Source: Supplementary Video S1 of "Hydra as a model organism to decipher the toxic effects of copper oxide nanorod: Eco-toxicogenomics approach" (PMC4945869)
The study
The authors expose the freshwater polyp Hydra magnipapillata 105 to copper oxide nanorods in its medium and examine morphology, feeding, regeneration, population growth and cellular responses. In the feeding assay, exposed and unexposed polyps are challenged either with live, freshly hatched Artemia nauplii (prey) or with 10 mM reduced glutathione, and watched under a stereo-zoom dissecting microscope with a camera.

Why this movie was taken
It is the reference for feeding behaviour, with live Artemia nauplii as prey. The caption gives only the video number; from the text and file order, these are polyps not exposed to nanorods, though the file does not label the treatment. Two whole polyps are in view in a single panel. A polyp has a tubular body column, a mouth region surrounded by tentacles, and a basal disc at the other end. There is no fluorescent marker; colours are those of the animals under the microscope light. 42 frames; frame interval, total duration and scale are not given.

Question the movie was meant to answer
How do the polyps, including their tentacles, mouth region and body, behave when live nauplii are offered?

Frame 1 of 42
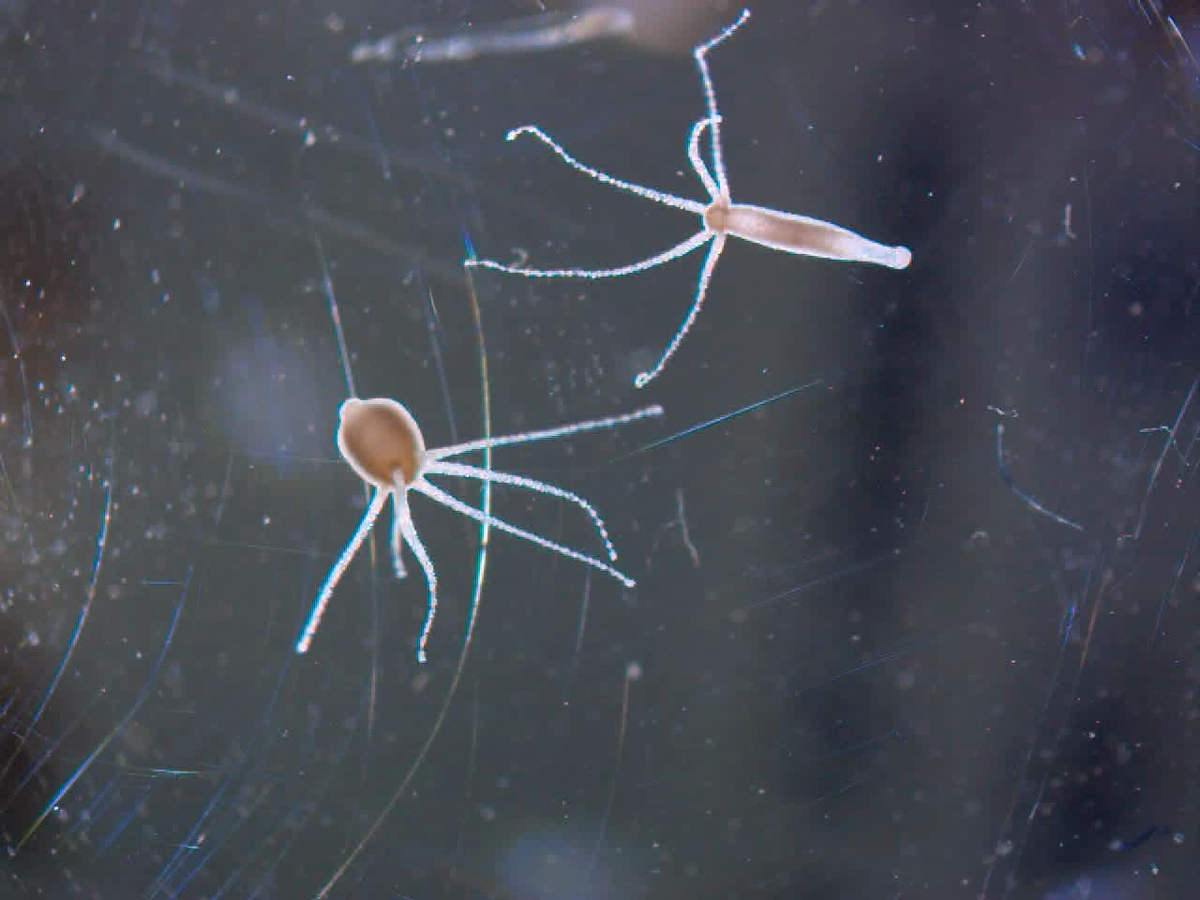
Each Hydra is a two-layered tube, with ectoderm outside and endoderm lining the gut, closed by a basal disc at one end and a mouth cone ringed by tentacles at the other. The tentacles are its hunting organs: ectodermal battery cells hold clusters of nematocytes, probably the source of the beaded texture along each arm here. From other work, prey contact fires these stinging capsules, some piercing and poisoning, others entangling. Reduced glutathione leaking from the wounded prey then evokes tentacle writhing, a tentacle ball and mouth opening in turn [PMC5922975], with a diffuse nerve net and epithelial muscle processes driving the movement. Offering live nauplii tests that whole chain, from capture to swallowing.

Both polyps are now in a waiting state, with no nauplius recognisable on any tentacle. The upper polyp holds its column relaxed and elongated, tapering to the basal disc, with four long tentacles spread widely to sweep a large volume of water and a fifth held shorter and hooked. The lower polyp has shortened its column into a ball, probably through its longitudinal ectodermal muscle processes, yet its six or so tentacles stay extended, so column and tentacles can hold different contractile states. Hydra contract spontaneously and when disturbed, so this posture alone does not indicate feeding; a recent meal is also possible.

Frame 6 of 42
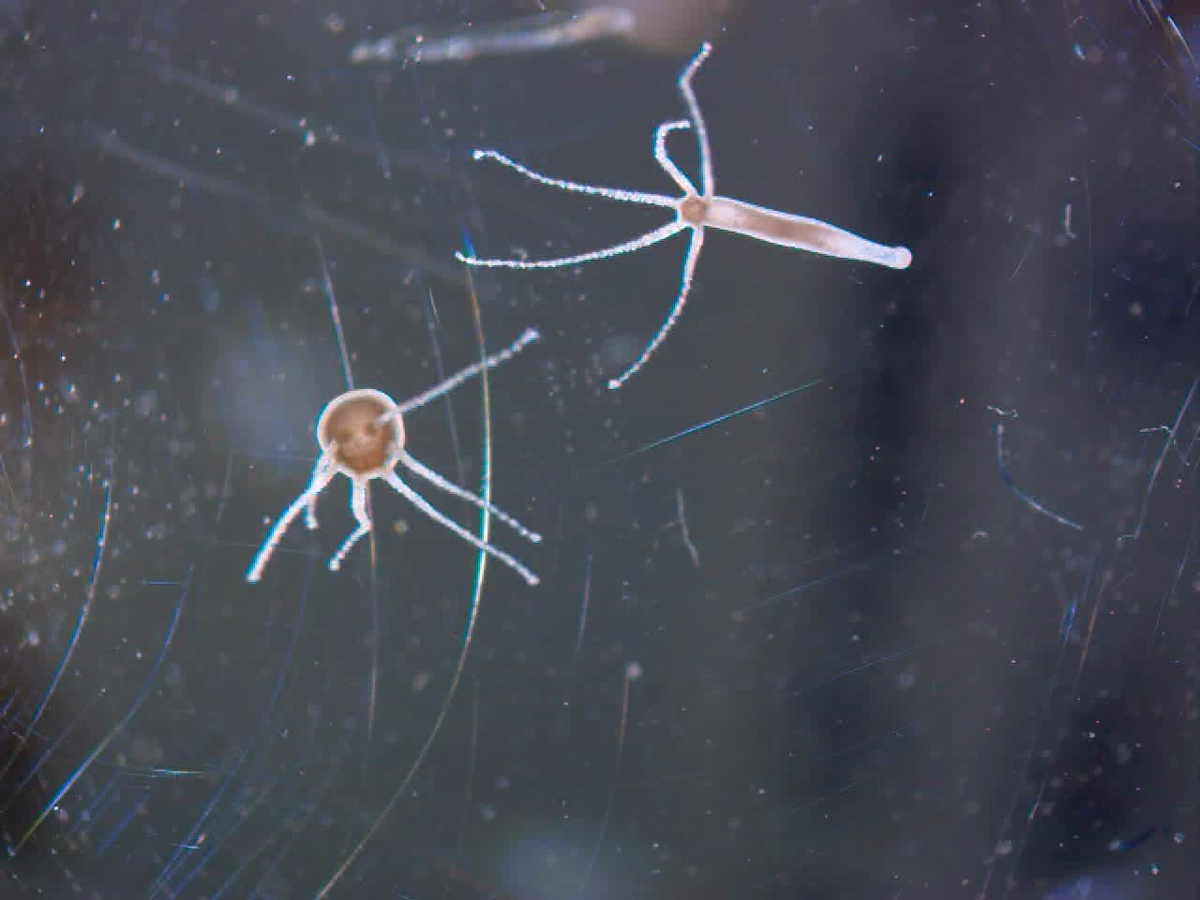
The lower Hydra is reorienting its oral end, still without visible prey capture. Its oval outline becomes round and several tentacle roots come to overlie the body, so the head is probably tilting toward the viewer; uneven contraction of the longitudinal muscle processes on one side of the column could do this. Its tentacles also look shorter, through active contraction, foreshortening or both. The ball shape noted earlier may therefore partly be a column seen end-on rather than one fully contracted.

Early on, one of its tentacles meets or crosses a tip of its neighbour's, then they part with no lasting attachment. Touch could have prompted the movement, but spontaneous activity is as likely.

The upper Hydra lengthens modestly: its basal disc stays put while the head advances, carrying the spread tentacles with it. Circular endodermal muscle processes probably squeeze the column longer. No tentacle folds to a mouth, so neither polyp has begun the feeding response.

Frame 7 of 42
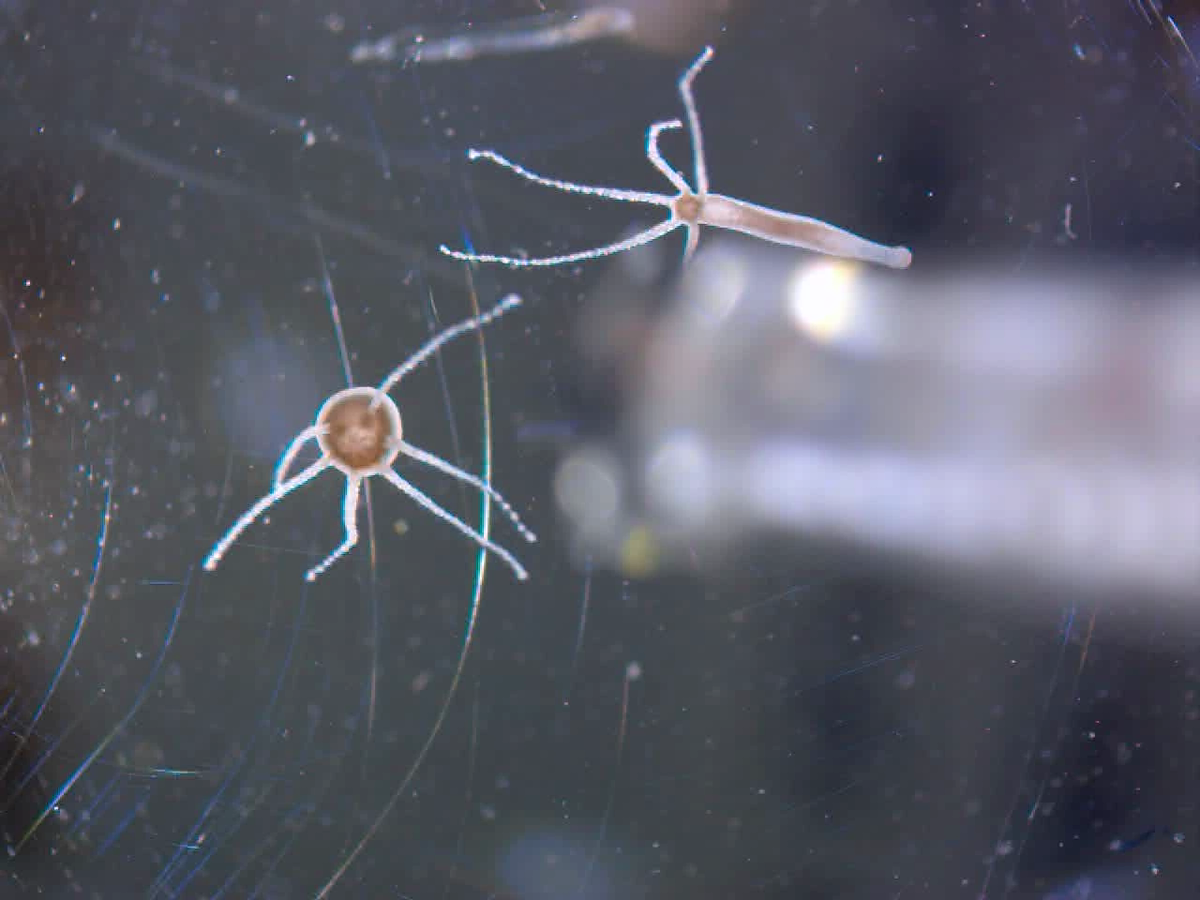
Both Hydra stay open for hunting as a large, out-of-focus object, probably the pipette bringing the nauplii, comes in beside them. From other work, strong mechanical stimulation makes Hydra contract into a ball, but here neither column shortens, so any water movement has not yet triggered that withdrawal. The upper polyp even edges its head slightly forward from its fixed basal disc. One of its tentacles is now mostly hidden by the object, so its apparent loss is not retraction.

The lower polyp continues to turn its oral end toward the viewer: its tentacle roots now sit around more of the round body, and the arms fan out more widely. Some also look longer, either by relaxing their longitudinal muscle processes or by swinging into the plane of view. This is probably continued spontaneous reorientation.

Faint yellowish spots near the object could be nauplii but are too blurred to identify. No tentacle holds prey or curls toward a mouth, so feeding has not visibly begun.

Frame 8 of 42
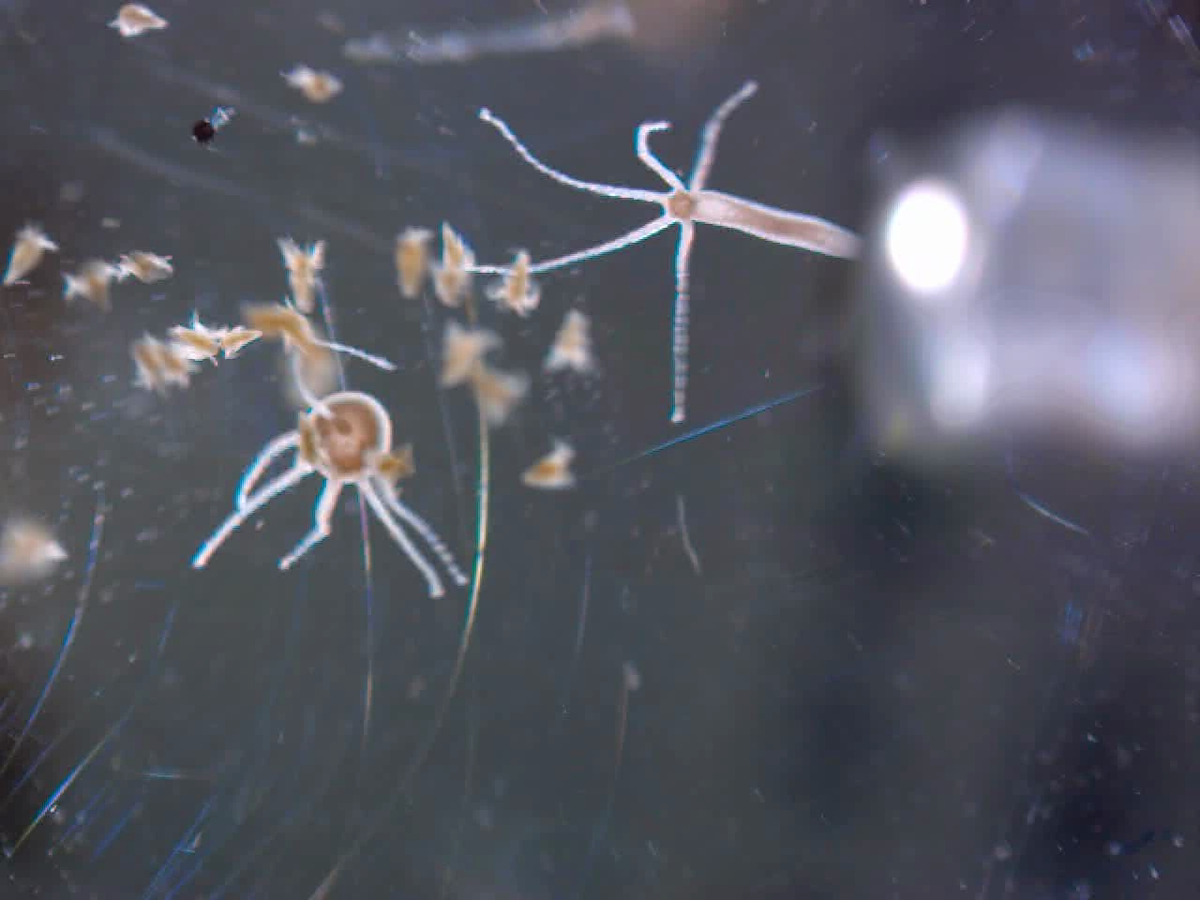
The hunting phase has begun: a dense batch of Artemia nauplii now surrounds the lower Hydra and reaches the outer part of one of the upper polyp's tentacles. Several nauplii lie along the lower polyp's uppermost tentacle, now sharply bent, and two sit against its body near the tentacle bases. These are the first likely contacts, where nematocytes would discharge, but overlap in one image cannot separate capture from nauplii passing above or below.

The bend could come from prey load, local contraction or the expelled water. The lower polyp's body and its two tentacles nearest the pipette also shift away from it, which favours a passive push by the water.

The upper polyp's hidden tentacle reappears fully extended, confirming that it had not retracted. Its regular beading fits clusters of nematocyte-bearing battery cells spaced apart by stretching. Neither column balls up, and no tentacle has clearly carried prey to a mouth, so glutathione-driven feeding is not yet evident.

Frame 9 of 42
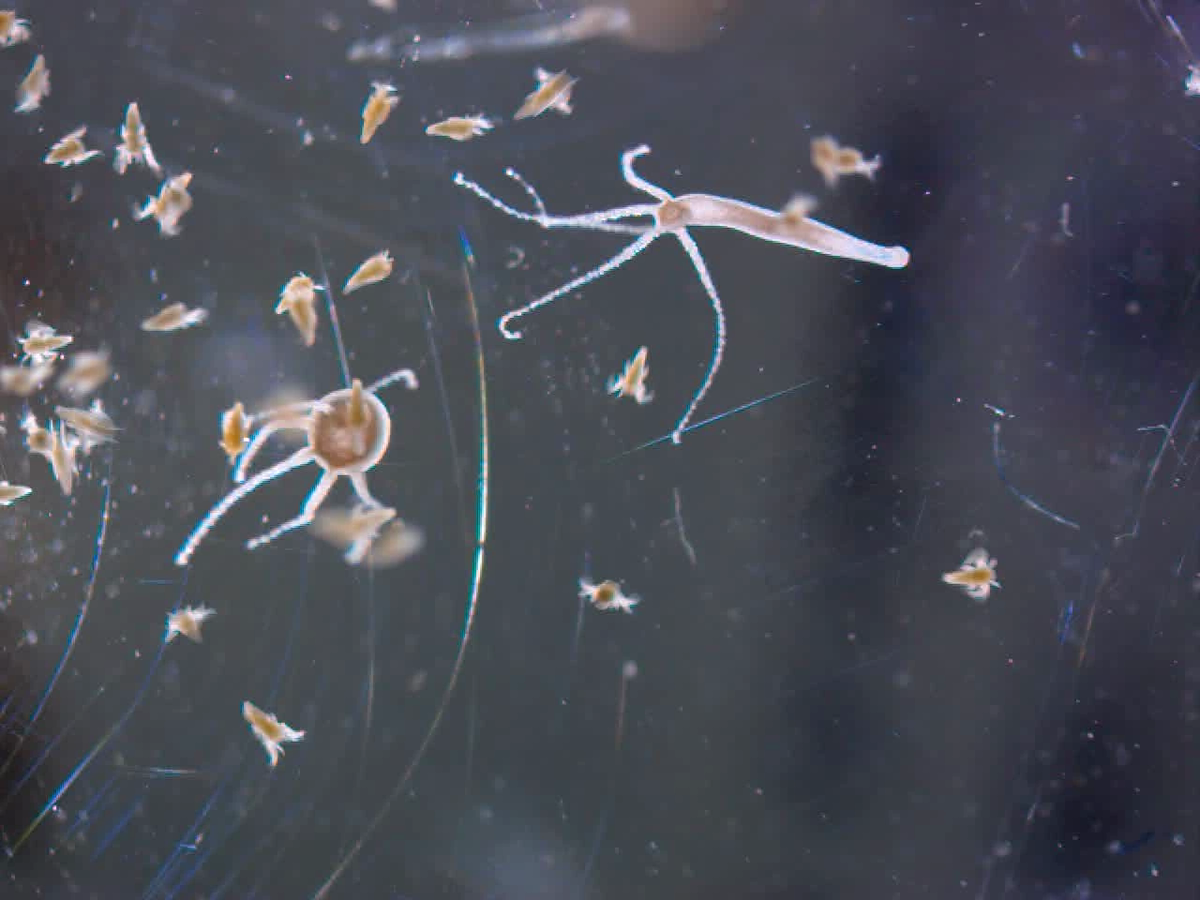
The lower Hydra has probably made its first captures. Its two tentacles on the side nearest the former pipette position, long and straight before, now appear as a short stub ending at blurred nauplii. Probably they have contracted and lifted toward the viewer with prey held by discharged nematocysts, although nauplii hiding the arms remain possible. Its uppermost tentacle also no longer extends fully, its tip now curled. Another nauplius lies over the round body, but overlap alone does not show that it has reached the mouth.

The upper Hydra holds no clear prey. The tentacle that seemed to touch nauplii is now free, with a hooked tip, so that overlap did not lead to lasting capture. Its upper tentacles swing away from the basal end, through residual flow, active bending or both. With the pipette gone, its column is still extended to the basal disc, with no visible withdrawal reflex; the blurred nauplius beside it is probably passing above. The free nauplii have scattered, so further encounters depend increasingly on their swimming into the tentacles.

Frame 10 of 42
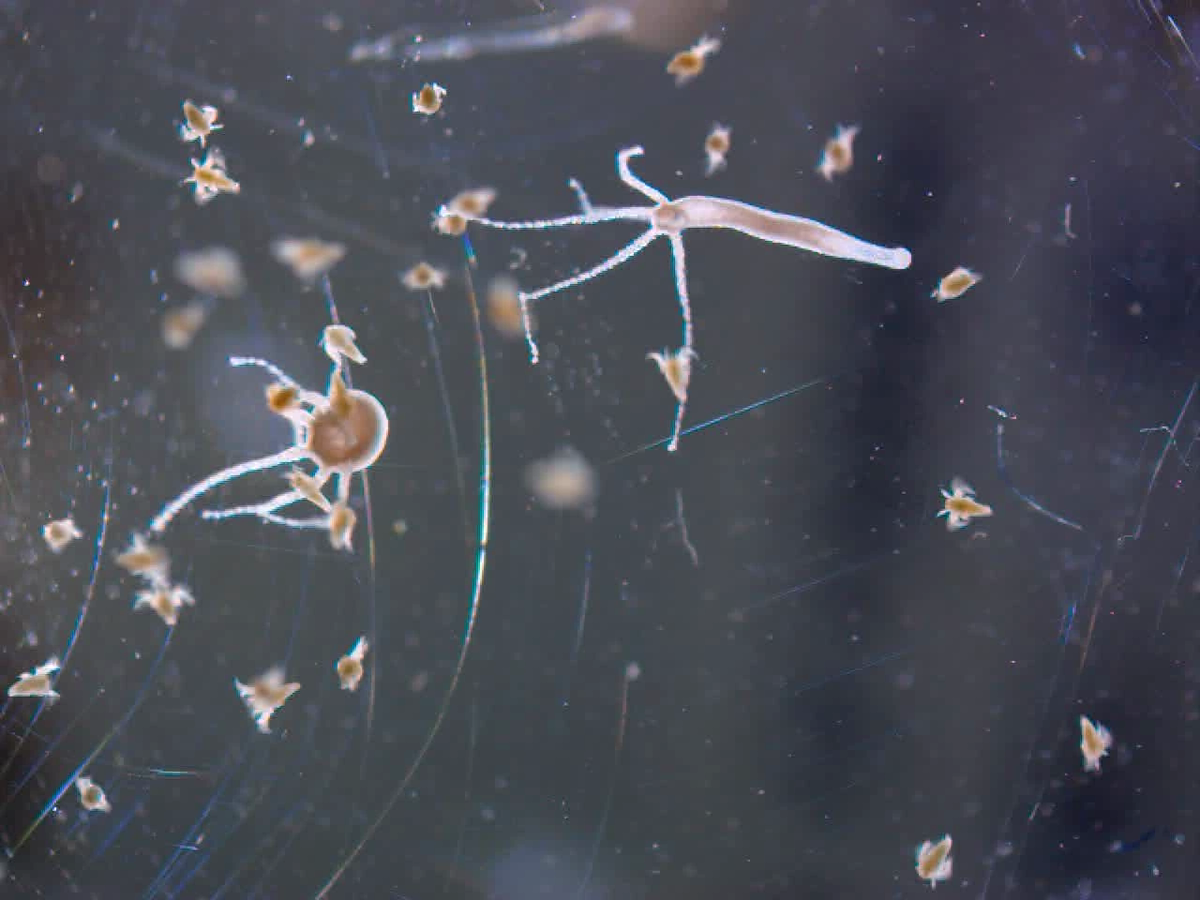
The lower Hydra now very probably holds several nauplii at once. While the free swimmers have redistributed, the nauplius over its body keeps nearly the same place and orientation, and another remains among the tentacles on the side away from its neighbour, as expected if discharged nematocysts anchor them. Two more lie on the lower tentacles. One sits at a sharp bend in an arm whose outer part is visible again, so the earlier "stub" was at least partly obscured or out of plane. A further nauplius tops the uppermost tentacle, now shortened and swung round, probably by local longitudinal muscle contraction.

The upper Hydra has its first likely contacts: nauplii overlie one tentacle's tip and another's shaft, while a third tentacle kinks beside a blurred one. These arms stay long, so capture is unproven. The nauplius over its column has gone, supporting mere passage above.

Neither column withdraws. The lower mouth is unresolved, so swallowing is not yet shown.

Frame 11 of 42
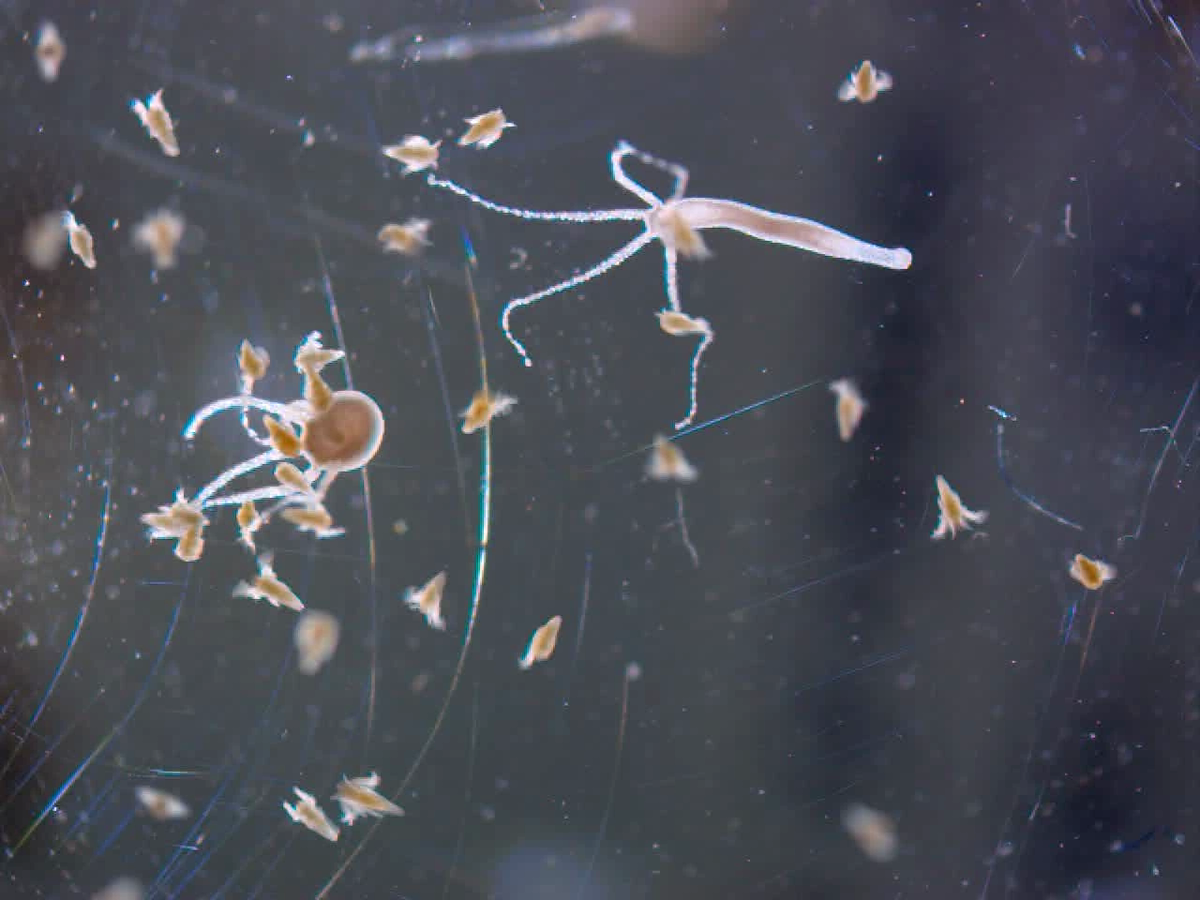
The upper Hydra now has its first convincing capture. The nauplius on its downward tentacle has stayed with that arm and lies about a third closer to the head, at a new sharp kink. The stretch between prey and head has shortened while the outer part stays extended, so longitudinal muscle processes probably contract locally and reel the prey in. The other two suspected contacts did not hold: both arms are now free of prey. A fifth, longer arm that had been swept outward beside another has swung back over the head to the column side, where its outer part crosses the short hooked arm and a blurred nauplius overlies the column near its base. That could be a catch bent toward the mouth, but a passing animal and a chance swing would look alike.

The lower Hydra is loading more arms. Nauplii persist near its tentacle bases, supporting anchorage by nematocysts, while others now cluster at the end of its long tentacle and sit on additional arms. The nauplius that overlapped the body now projects from its edge, so it was not swallowed. Neither mouth visibly opens, and the upper column remains extended.

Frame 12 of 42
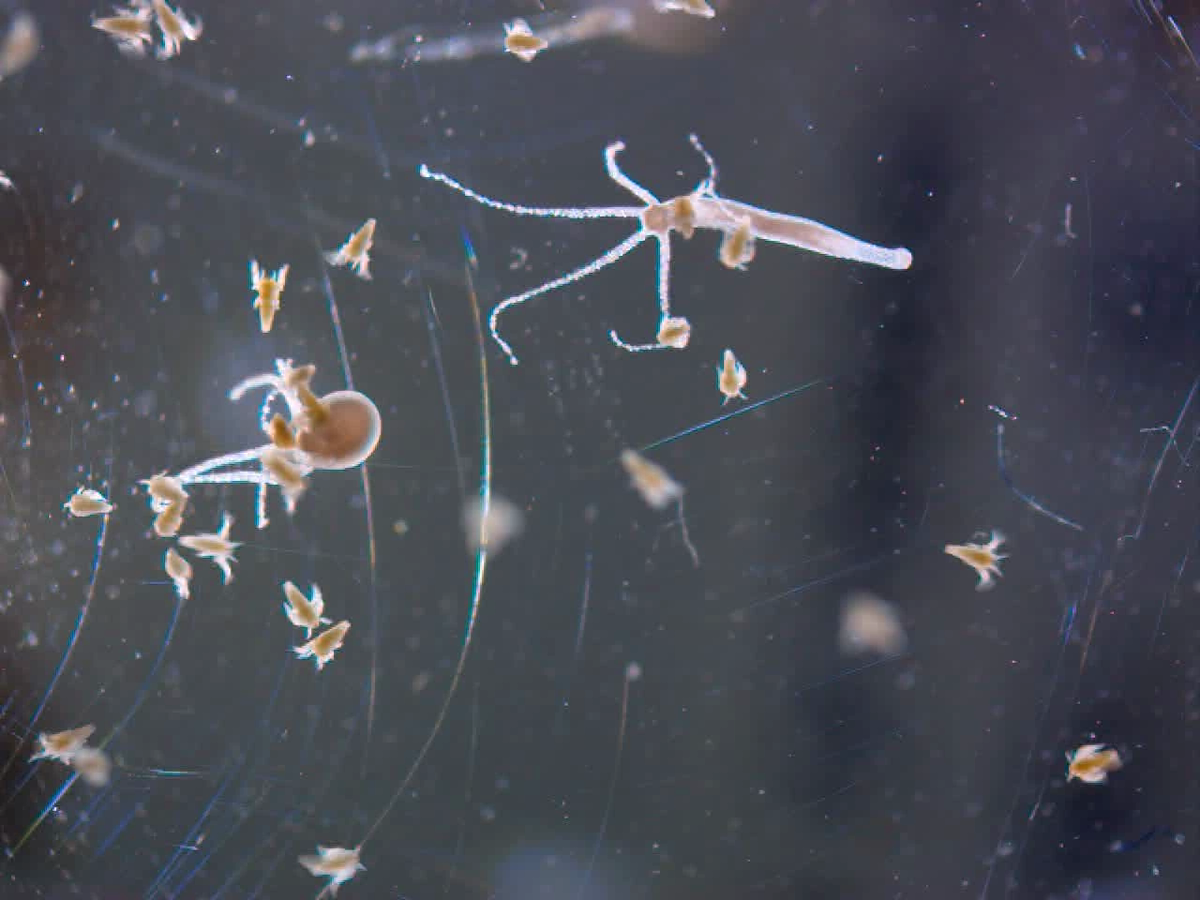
The lower Hydra is shifting from catching to gathering. Nauplii stay beside its tentacle bases while the free swimmers have all redistributed, as expected if discharged nematocysts hold them. The prey below the head now lies closer to it, and the upper arched arm is shorter, probably through longitudinal muscle contraction. Two long arms remain extended with prey clumped at their ends. Not every contact lasts: the nauplius at one upper arm's tip is gone from there, and a lower arm now hangs bare, so some prey may have escaped or only overlapped.

The upper Hydra still holds its nauplius at the kink, but no nearer the head, so reeling in has paused. That arm's free outer part has shortened and swung sideways. The long arm on the column side is now folded into a loop, and a second nauplius hangs beside the column at the end of a thin strand running from that loop, so this arm has probably caught it too. Another nauplius lies across the head at the same arm's base, making its capture likelier, but neither mouth visibly opens.

